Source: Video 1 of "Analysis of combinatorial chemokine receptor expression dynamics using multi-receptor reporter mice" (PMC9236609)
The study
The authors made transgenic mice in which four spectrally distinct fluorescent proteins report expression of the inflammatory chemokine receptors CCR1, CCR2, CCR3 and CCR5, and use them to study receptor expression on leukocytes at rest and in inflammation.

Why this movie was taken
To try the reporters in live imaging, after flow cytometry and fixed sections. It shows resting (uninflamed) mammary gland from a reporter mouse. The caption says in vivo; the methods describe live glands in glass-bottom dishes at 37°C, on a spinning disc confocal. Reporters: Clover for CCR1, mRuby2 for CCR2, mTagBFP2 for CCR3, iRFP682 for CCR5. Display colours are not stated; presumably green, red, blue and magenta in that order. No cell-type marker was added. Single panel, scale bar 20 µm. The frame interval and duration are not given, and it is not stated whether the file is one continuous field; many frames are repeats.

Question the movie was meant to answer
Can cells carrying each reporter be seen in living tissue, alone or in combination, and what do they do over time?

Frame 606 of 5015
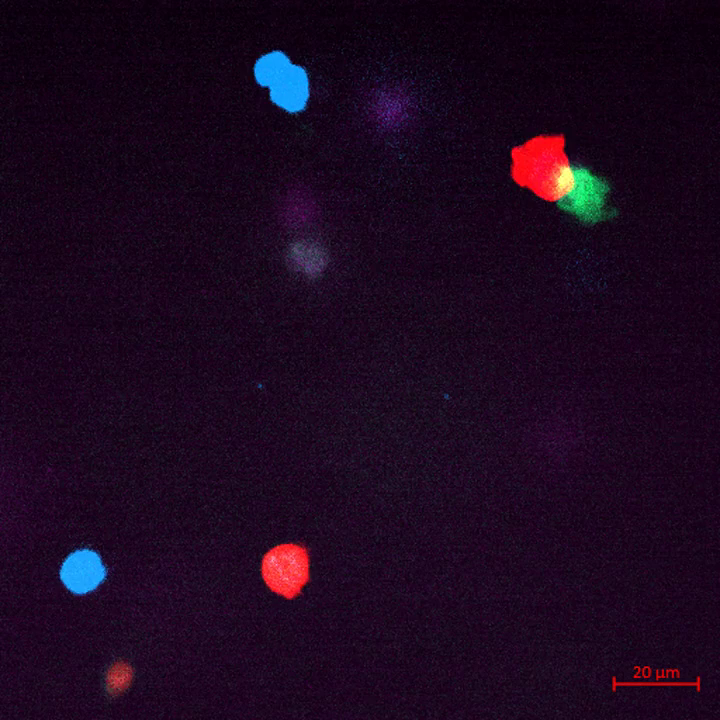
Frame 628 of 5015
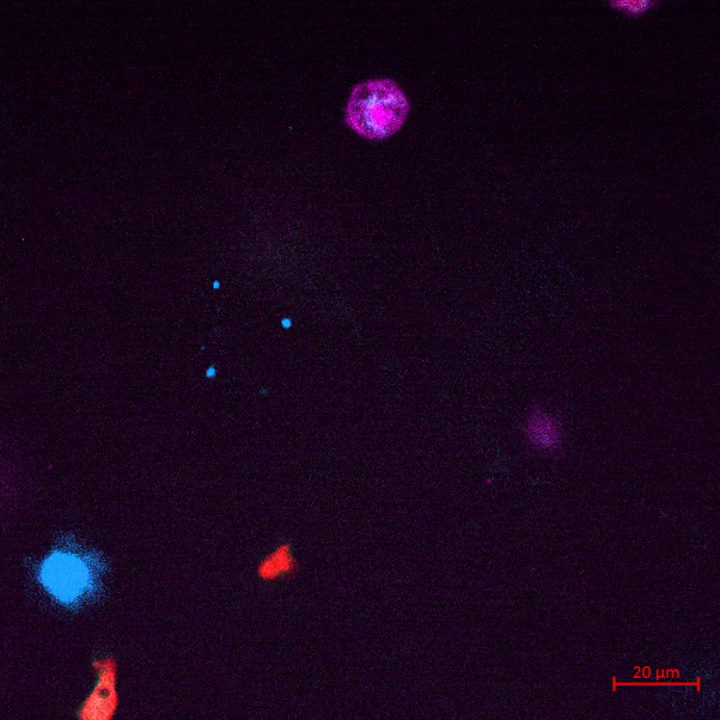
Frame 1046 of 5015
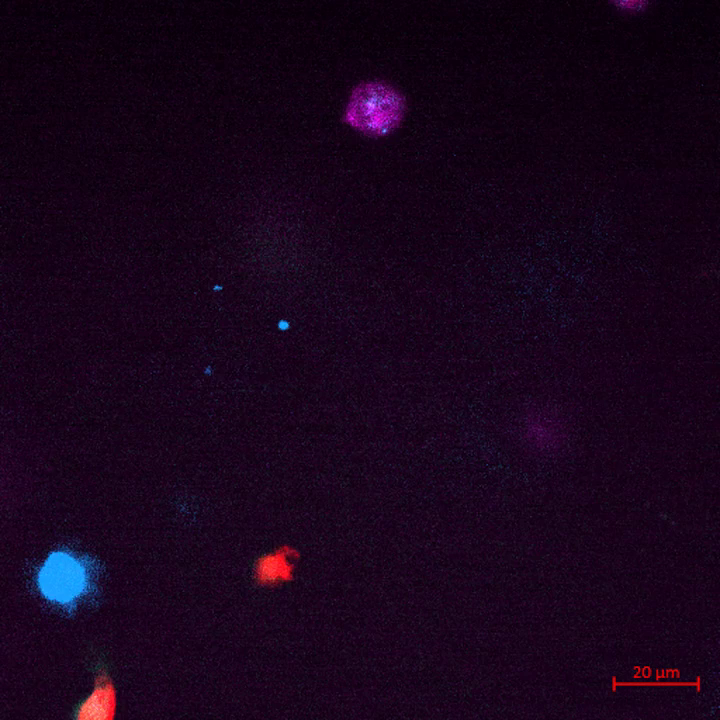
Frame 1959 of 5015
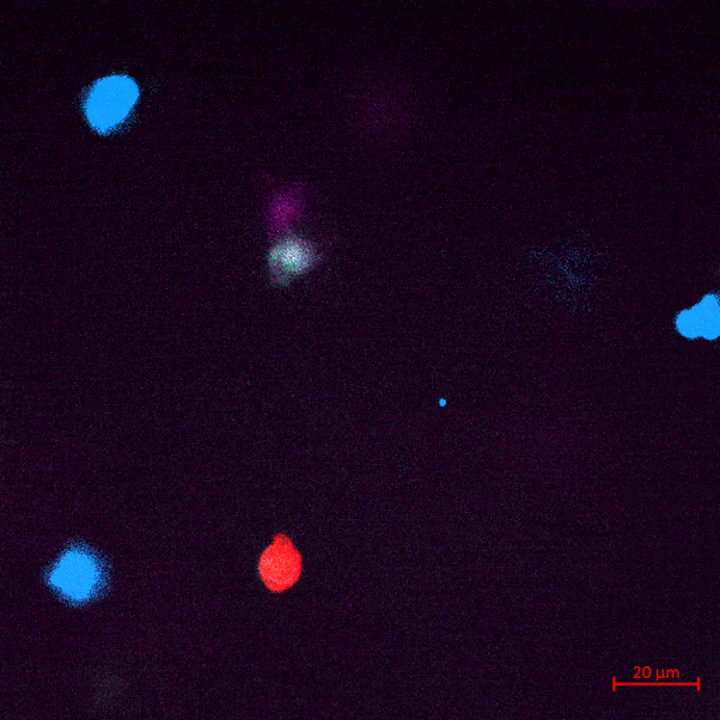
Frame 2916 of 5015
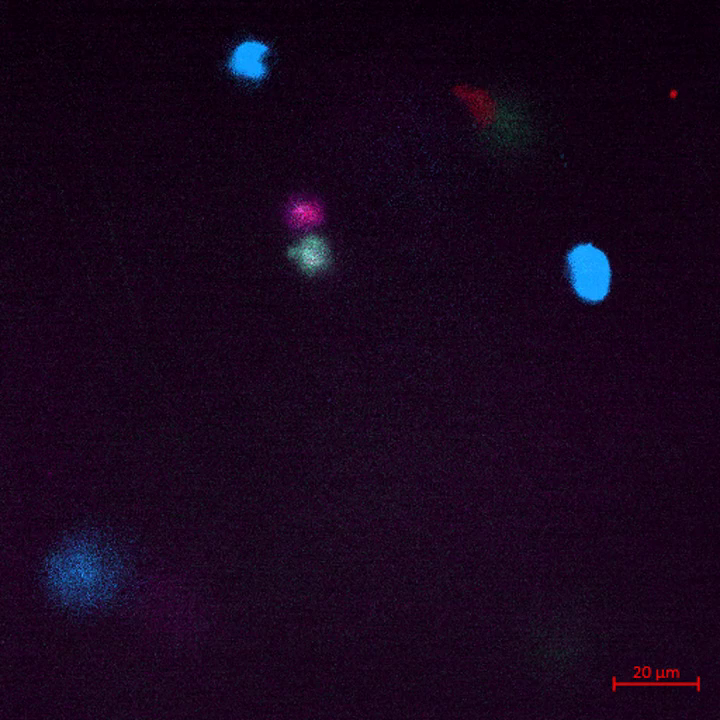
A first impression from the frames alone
Channel offset works as a built-in velocity vector and looks nearly proportional to step size. The notes measured CCR2 leading CCR1 by about 9 µm when one cell moved about 14 µm per time point, and by about 4 µm when another moved 4-6 µm. The offset/step ratio is therefore roughly 0.6-0.9 in a fast and a slow cell, while stationary cells show almost no split. A shared ratio is what one co-expressing cell exposed at a fixed delay would give. It is larger than the quarter-step expected from four equally spaced exposures. So the CCR1-CCR2 delay may take up most of the cycle, the path may be more winding than the net step, or cells may move in bursts. The CCR1 profile is often hazier than the CCR2 profile (573, 1002, 2432), which could record movement in depth between exposures. Channel order and delay are not given.

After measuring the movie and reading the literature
Red-green split is one moving cell photographed twice
Each of three crawling red-and-green cell tracks in this movie looks like a red cell leading a green one, but is best explained as one cell carrying both labels, with its green image taken about half a cycle before its red image.

Some crawling cells in this movie look like a red (CCR2) cell dragging a green (CCR1) one. The first reader proposed one cell carrying both reporters, photographed at two moments, with a gap proportional to its movement. The one-cell explanation holds up for three of three tracks; strict proportionality is only partly shown, and the cause is inferred because there are no timestamps and no simultaneous recording.

The file first had to be put in order: 35 time points in one focal plane, then the next, through 24 planes, each image held six frames. Rebuilt, it shows three moving two-colour tracks, perhaps not three independent cells.

In 14 of 14 usable pairs the red centre lies between the green centre of the same time point and that of the next. The fast tracks have gaps of 4-11 um for steps of 9-21 um, the slow one 1.6-3.8 um for 3.4-5.7 um. Pooled, the gap is 0.49 of the step (0.43-0.58), and 0.48-0.57 when any track is left out, not 0.6-0.9. Depth gives 0.54. Two of two stationary cells show about 0.5 um.

Against proportionality: within the long fast track and within the slow one a fixed gap predicts as well (proportional better in 3 of 7 and 3 of 5 pairs). The relation comes from fast against slow tracks. Single fractions scatter from 0.34 to 0.94.

The strongest clue to the cause is independent of the gaps: the last time point holds green alone in 15 of 15 sampled planes. The simplest reading is that the run stopped after a green stack, so green comes first and each colour takes its own stack. Red as third of four equal stacks would give half a step, but that order is not shown.

A red leader with a green follower remains the main rival. It would fit the constant gaps, but not the slow track, where the colours overlap inside single focal planes (medians 0.50-0.86), nor 8 of 14 gaps below half a cell diameter.

The passages and figures examined in the paper give no channel order, interval or offset. It reports a small CCR1/CCR2 monocyte population, later described as a distinct subset (PMC11215633). That sequential colours give spatiotemporal artefacts is stated in print (PMC13377594).

The result is an acquisition artefact of an ordinary kind: a warning that in these tracks the split should not be read as paired cells or polarised receptors.

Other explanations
(a) Two cells, red leader and green follower: about 5%. For: a follower also gives forward-pointing offsets, and within B and within C a fixed gap predicts as well as a proportional one; in B the same-plane overlap is often low (medians 0.10-0.67). Against: 8 of 14 offsets are below half a cell diameter (mean 13 um); C overlaps by medians of 0.50-0.86 inside single planes; the depth offset tracks the depth step; the green-only last time point independently shows that channels are taken at different times.
(b) Polarised reporter in one cell: about 1%. Cytosolic reporters are not expected to separate by 10 um (established knowledge); whole outlines are displaced and the next Clover image occupies ground ahead of red.
(c) Fixed misregistration: not the main cause; stationary cells show about 0.5 um. An axial shift of about 0.85 plane is possible, measured on a white cell contaminated by far-red and drifting in depth.
(d) Channels interleaved plane by plane: rejected by the green-only last time point in 15 of 15 planes and by the offset size.
(e) Delay of most of the cycle, or bursts (the reader): the pooled fraction 0.49 (0.43-0.58) is below 0.6-0.9, but C alone (0.57, CI 0.40-0.79) does not exclude a longer delay.

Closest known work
PMC13377594 (opened at passages): nearest for the cause. It states that sequential multicolour acquisition gives spatiotemporal chromatic artefacts because colours are recorded at different times, and builds simultaneous acquisition. Same principle; it does not measure crawling leukocytes. PMC11215633 (opened): nearest for the cells; same laboratory and mice, CCR1/CCR2 co-expressing monocytes are a distinct small subset; no live imaging in the passages read. PMC9236609 (source, opened): same movie, no offset analysis. PMC4569691 and PMC6985699: abstract openings only, not opened. Left as new: only that this video contains the artefact and its size (about half a step, three tracks).

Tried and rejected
Shear of the centroid with depth, to read scan direction and stack duration: 0.002 +/- 0.009 (Clover) and 0.013 +/- 0.008 (mRuby2) step per plane, no signal; the expected value is about 0.01, so the test lacks power. Fixed-gap against proportional within a track: does not favour proportionality. Axial width as haze: small, mixed sign (mRuby2 minus Clover -0.33, +0.57, -0.50 plane in B, A, C), so a systematically broader Clover profile is not established. Order of mTagBFP2 and iRFP682: not determined. Exact-repeat search at 9-frame sampling found none; the 6-frame hold came from phase correlation.

